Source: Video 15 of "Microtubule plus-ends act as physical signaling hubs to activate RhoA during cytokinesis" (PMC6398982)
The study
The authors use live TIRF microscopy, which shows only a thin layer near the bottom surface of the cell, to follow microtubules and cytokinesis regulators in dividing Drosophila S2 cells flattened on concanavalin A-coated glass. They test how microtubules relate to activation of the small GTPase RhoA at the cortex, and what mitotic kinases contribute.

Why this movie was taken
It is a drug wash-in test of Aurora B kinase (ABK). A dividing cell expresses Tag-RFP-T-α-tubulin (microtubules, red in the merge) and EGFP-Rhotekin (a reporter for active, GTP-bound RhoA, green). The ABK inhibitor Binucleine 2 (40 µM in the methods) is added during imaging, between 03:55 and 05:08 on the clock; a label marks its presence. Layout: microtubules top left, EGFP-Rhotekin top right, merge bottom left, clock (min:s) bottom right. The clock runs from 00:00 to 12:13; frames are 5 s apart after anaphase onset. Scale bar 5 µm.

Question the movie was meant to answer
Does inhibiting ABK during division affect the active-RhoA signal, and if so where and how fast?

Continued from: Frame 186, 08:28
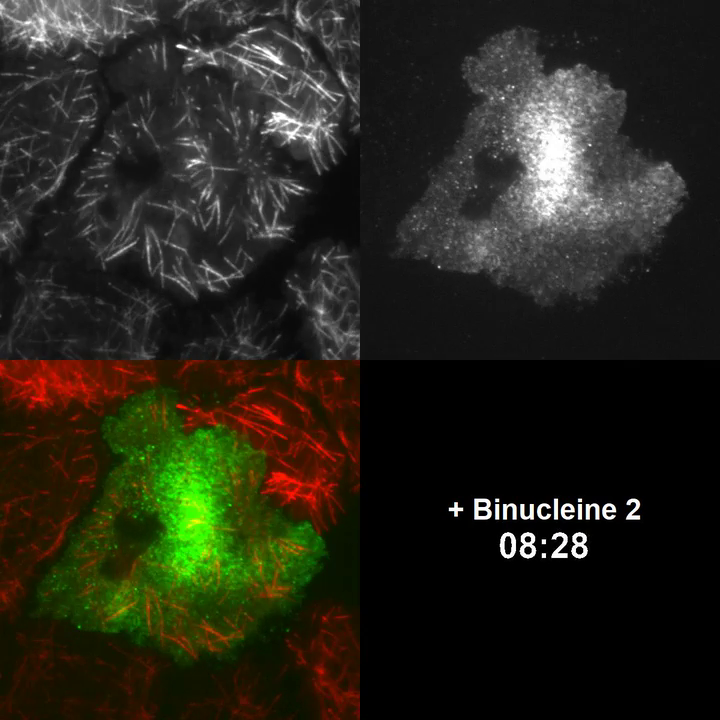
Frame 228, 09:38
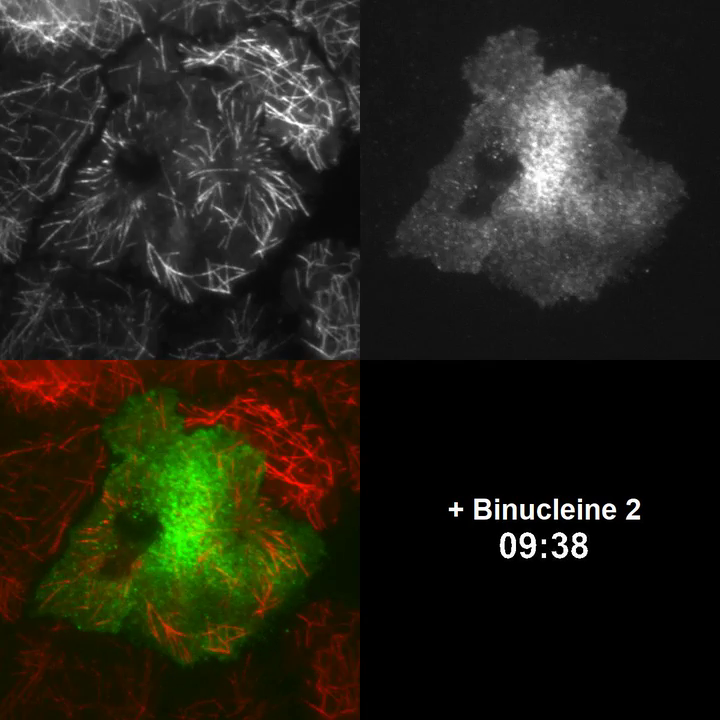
The cell's equatorial RhoA zone stops growing, holds for most of this interval and begins to decline at its end, at least 270 s after Binucleine 2 was added. Rhotekin stays intense and broad between the asters until about 09:20; by 09:38 its excess over the neighbouring cortex is down by roughly a seventh. The lower end fades first, from about 08:40, and the centre follows, while the upper band still holds. The side margin sinks to the level of the surrounding cortex by about 09:00 and the other aster's lower patch also dims, so RhoA is not simply shifting outward; bleaching or slight defocus could add to the loss.

The asters have not collapsed. Tubulin in the neighbours is about as bright at both ends of the interval, yet both asters show longer radial microtubules, and some still reach the band. GTP hydrolysis is probably starting to outpace RhoA activation despite these contacts, as expected if Aurora B inhibition weakens centralspindlin–Pebble signalling. A basal equatorial zone also fades within minutes in an untreated companion cell of this study, however, so normal decay is a serious alternative. No furrow has formed.

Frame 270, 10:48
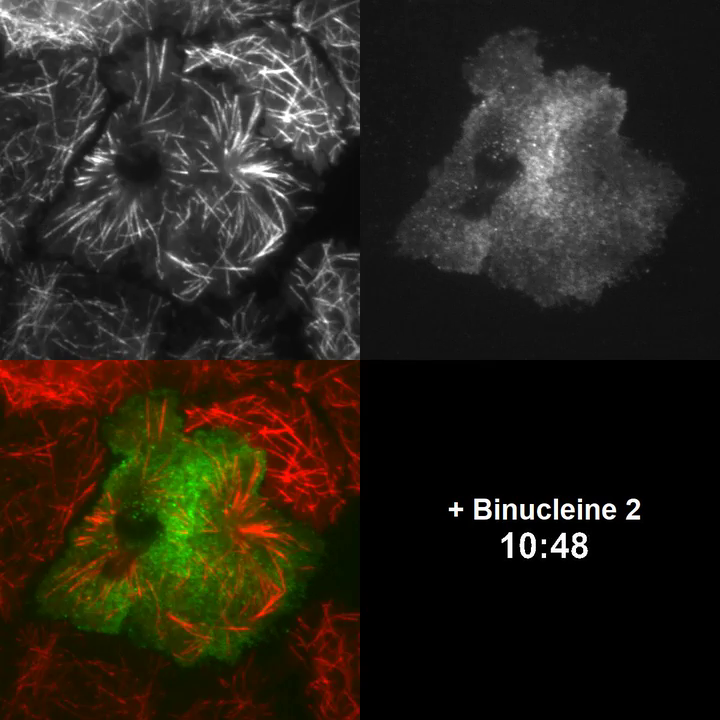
The cell is now losing active RhoA from its equator, at least 340 s after Binucleine 2 was added. The Rhotekin band falls steadily from 09:38 to about 10:30, with its excess over neighbouring cortex down by about a third, then levels off; by 10:48 it is a weaker, narrower strip whose lower end has faded. The margins and lobes, already dim, change far less, so bleaching or focus alone is unlikely to explain an equatorial loss. The bright puncta keep thinning out as well, as they have done since before the drug's effects appeared, so they are not a stable reference. GTP hydrolysis is probably outpacing Pebble-driven loading, as expected from Aurora B inhibition, although normal decay of the basal zone remains possible.

The nearer aster becomes much fuller, with longer, denser microtubules, and the other aster grows less. The neighbours also brighten, but the nearer aster gains about a quarter relative to them, mostly after 10:00, so the growth is real, perhaps from falling Cdk1 activity or the drug. Microtubules still reach the fading band, and others extend into the upper lobe without raising Rhotekin there, so the tracks have apparently lost activating capacity. No furrow has formed.

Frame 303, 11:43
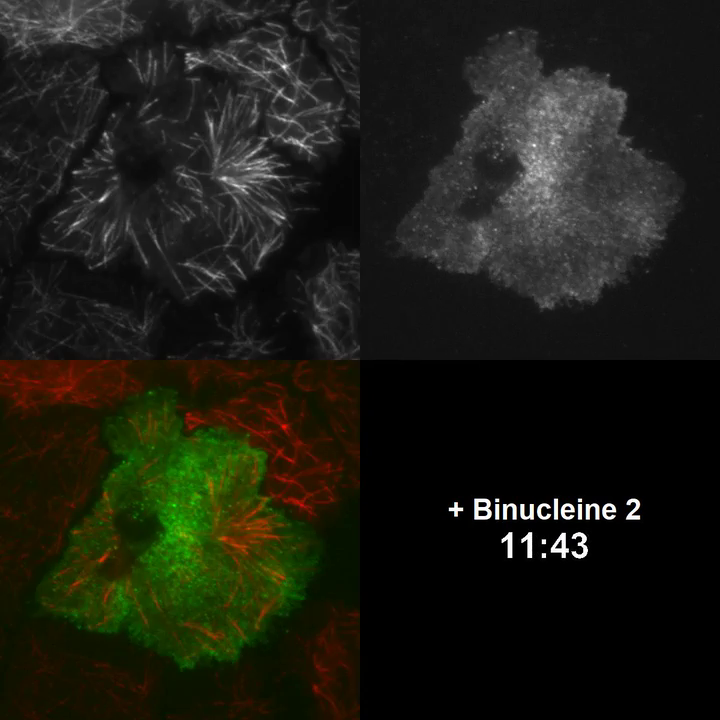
The cell keeps losing active RhoA from its equator, at least 395 s after Binucleine 2 was added, but the zone is not yet gone. At 10:53 the Rhotekin between the asters is already far below its peak, and it declines further, gradually and without any lasting recovery. By 11:43 it is a softer patch on the basal cortex between the asters, with a fainter extension toward the upper lobe. The surrounding cortex changes little, so the equatorial contrast has fallen by roughly a quarter in this minute. RhoA loading probably continues at a reduced rate that no longer matches GTP hydrolysis.

Both asters remain extensive, and the nearer one still gains microtubules relative to the neighbours, with a dense fan reaching toward its own pole and margin without rebuilding RhoA there. A thin process from it, and several short microtubules, still lie within the fading zone. This fits lost signalling capacity after Aurora B inhibition rather than loss of the array, though normal decay remains possible. Tubulin's drop at 11:43 is shared by the neighbours, so it is not depolymerization. No furrow has formed.

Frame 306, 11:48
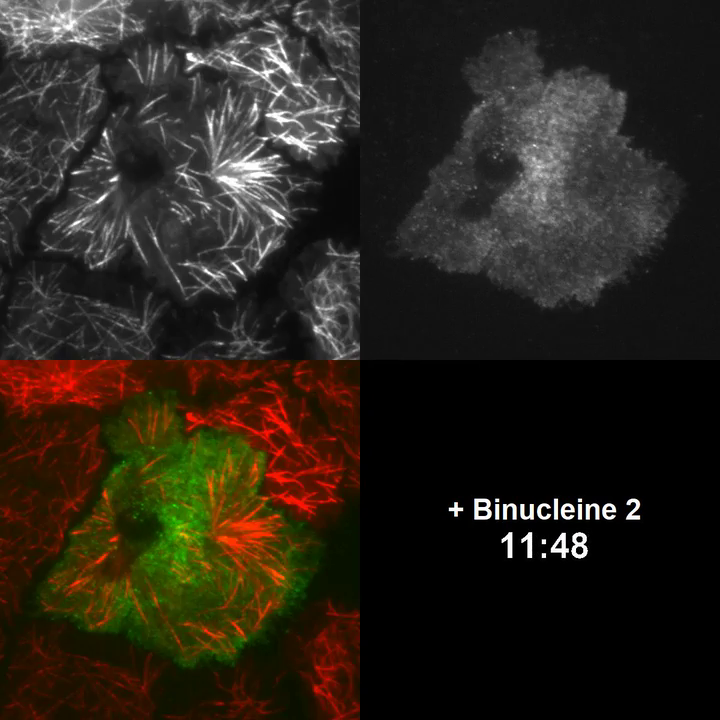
The cell still holds a weakened zone of active RhoA between its asters at least 400 s after Binucleine 2 was added, and these 5 s bring no measurable change there. Rhotekin at the equator, the upper lobe and the margins stays within ordinary fluctuation. The remaining enrichment suggests that some Pebble activity persists, or that the last RhoA-GTP is being cleared slowly.

The asters keep their layout. Several short microtubules lie within the fading zone in both frames, some near the end of a thin process from the nearer aster. RhoA has therefore weakened with microtubules still in place, which fits lost signalling better than lost tracks. Tubulin's sharp rise is shared by the neighbours, so it does not show new polymerization. No furrow has formed.

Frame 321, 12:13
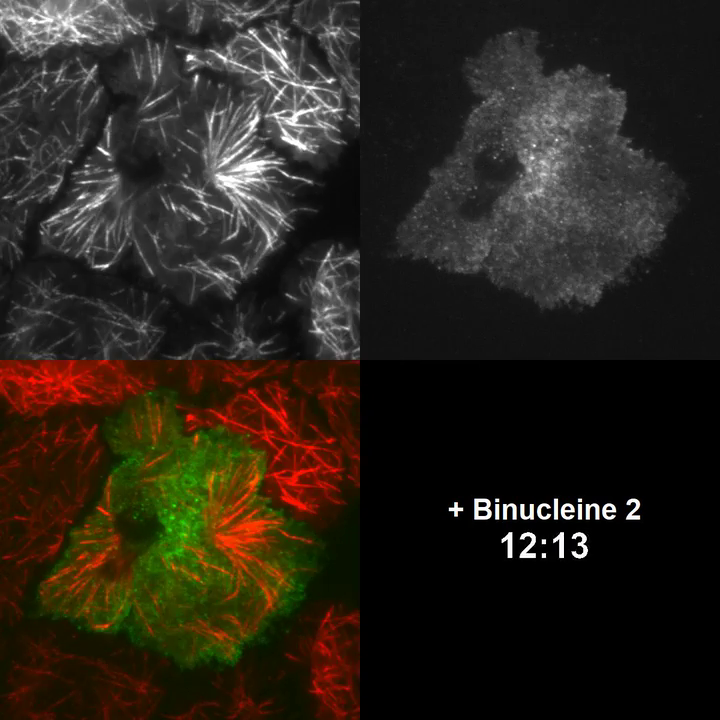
The cell ends the recording with a weakened but persistent zone of active RhoA between its asters, at least 425 s after Binucleine 2 was added. Rhotekin dips a little further by about 11:58 and then holds, so some RhoA loading probably continues. No furrow has formed.

The nearer aster keeps its dense fan toward its own pole and margin, but its thin process into the equator shortens and is largely gone by 12:13. Short microtubules remain lower in the gap. Rhotekin persists where the process withdrew, so RhoA there does not closely track microtubule contact at this timescale.

Across the movie, peripheral RhoA faded first, while the equatorial band strengthened for minutes under the drug before declining, with both asters still extensive. This fits Aurora B sustaining RhoA signalling at microtubule tips: in other work Binucleine 2 removes MKLP1 and Polo from the tips within minutes [PMC6784142], and in a companion cell of this study MKLP1 stayed at the midzone meanwhile, which could explain a more resistant equator. Untreated companion cells show that both marginal patches and the basal equatorial zone can fade without the drug, so this one cell cannot fix the cause of either loss.

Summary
A dividing cell places its furrow by activating RhoA at the equatorial cortex. From other work, centralspindlin and the RhoGEF Pebble load RhoA with GTP; in S2 cells they act partly from the tips of astral microtubules, whose assembly as signalling sites needs Aurora B [PMC6784142]. None of these regulators is labelled here; Rhotekin shows only the active RhoA.

At 00:00 the cell has a compact spindle and no RhoA zone. From about 01:30, in anaphase, the asters separate, and RhoA becomes active beside the midzone and at the lobes. From 02:40 the side and lower margins gain it strongly, where microtubule clusters fan toward them. The equatorial foci have joined into a band by 05:08, when Binucleine 2 is first marked. Nothing changes clearly through 05:48. Peripheral RhoA then fades, mostly between 06:10 and 08:30, while the equatorial zone strengthens and widens to a plateau from about 08:00 to 09:20. That zone declines steadily from then, fastest until about 10:30, and is weak but visible at 12:13. The nearer aster grows much fuller after 10:00. No furrow forms. Loss of GEF signalling probably lets GTP hydrolysis win, first peripherally and then equatorially.

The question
The movie answers this partly. After Binucleine 2, active RhoA does fall, but unevenly. The side margin loses about half its excess over the surrounding cortex within roughly two minutes of the drug label and all of it by about 09:00. The equatorial zone instead grows, is stronger at 09:38 than at 05:13, and weakens only from about four minutes after the label, without vanishing by 12:13. RhoA at the margins, near microtubule tips, is therefore lost early and equatorial RhoA late.

Companion movies support a drug effect at the tips. Under Binucleine 2, MKLP1 leaves marginal tips within about two and a half minutes but stays at the midzone, and in another treated cell a marginal RhoA patch is lost as tip MKLP1 declines. They also limit the conclusion. In one untreated cell a marginal patch faded while the equatorial band formed; in another the basal equatorial zone faded over about six minutes while a marginal patch with Polo-marked tips lasted longer. The late equatorial decline here may therefore be normal. The unrecorded interval from 03:55 to 05:08, ruffle loss and bleaching also prevent a firm cause.

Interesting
1. The equator carries strong active RhoA for minutes without ingressing; its margin moves no more than the rest of the outline, by less than about 1 µm. Contractility may be blocked downstream, or adhesion to concanavalin A may resist it. The absence of a furrow is clear; the cause is not. Imaging myosin II and actin with and without drug, on weaker adhesion, would test this.

2. The nearer aster's tubulin roughly doubles relative to the neighbours between 06:40 and 12:13, as a long fan toward its pole and margin, while tubulin in the gap between the asters stays about constant. Growth is thus directed away from the equator rather than drawn from it. Falling Cdk1 activity or the drug could be the cause. I am fairly confident of the rearrangement, less of the cause, because TIRF misses deeper midzone microtubules. Confocal imaging and EB1 tracking in vehicle-treated cells would help.

3. The bright Rhotekin puncta thin out continuously, from dense at 00:00 to sparse by 09:38, and they do so in an untreated cell too, so this is not a drug effect. They may be vesicles leaving the basal cortex, or probe lost to bleaching or drawn into active zones. A RhoA-binding-dead Rhotekin, membrane markers and FRAP would separate these.

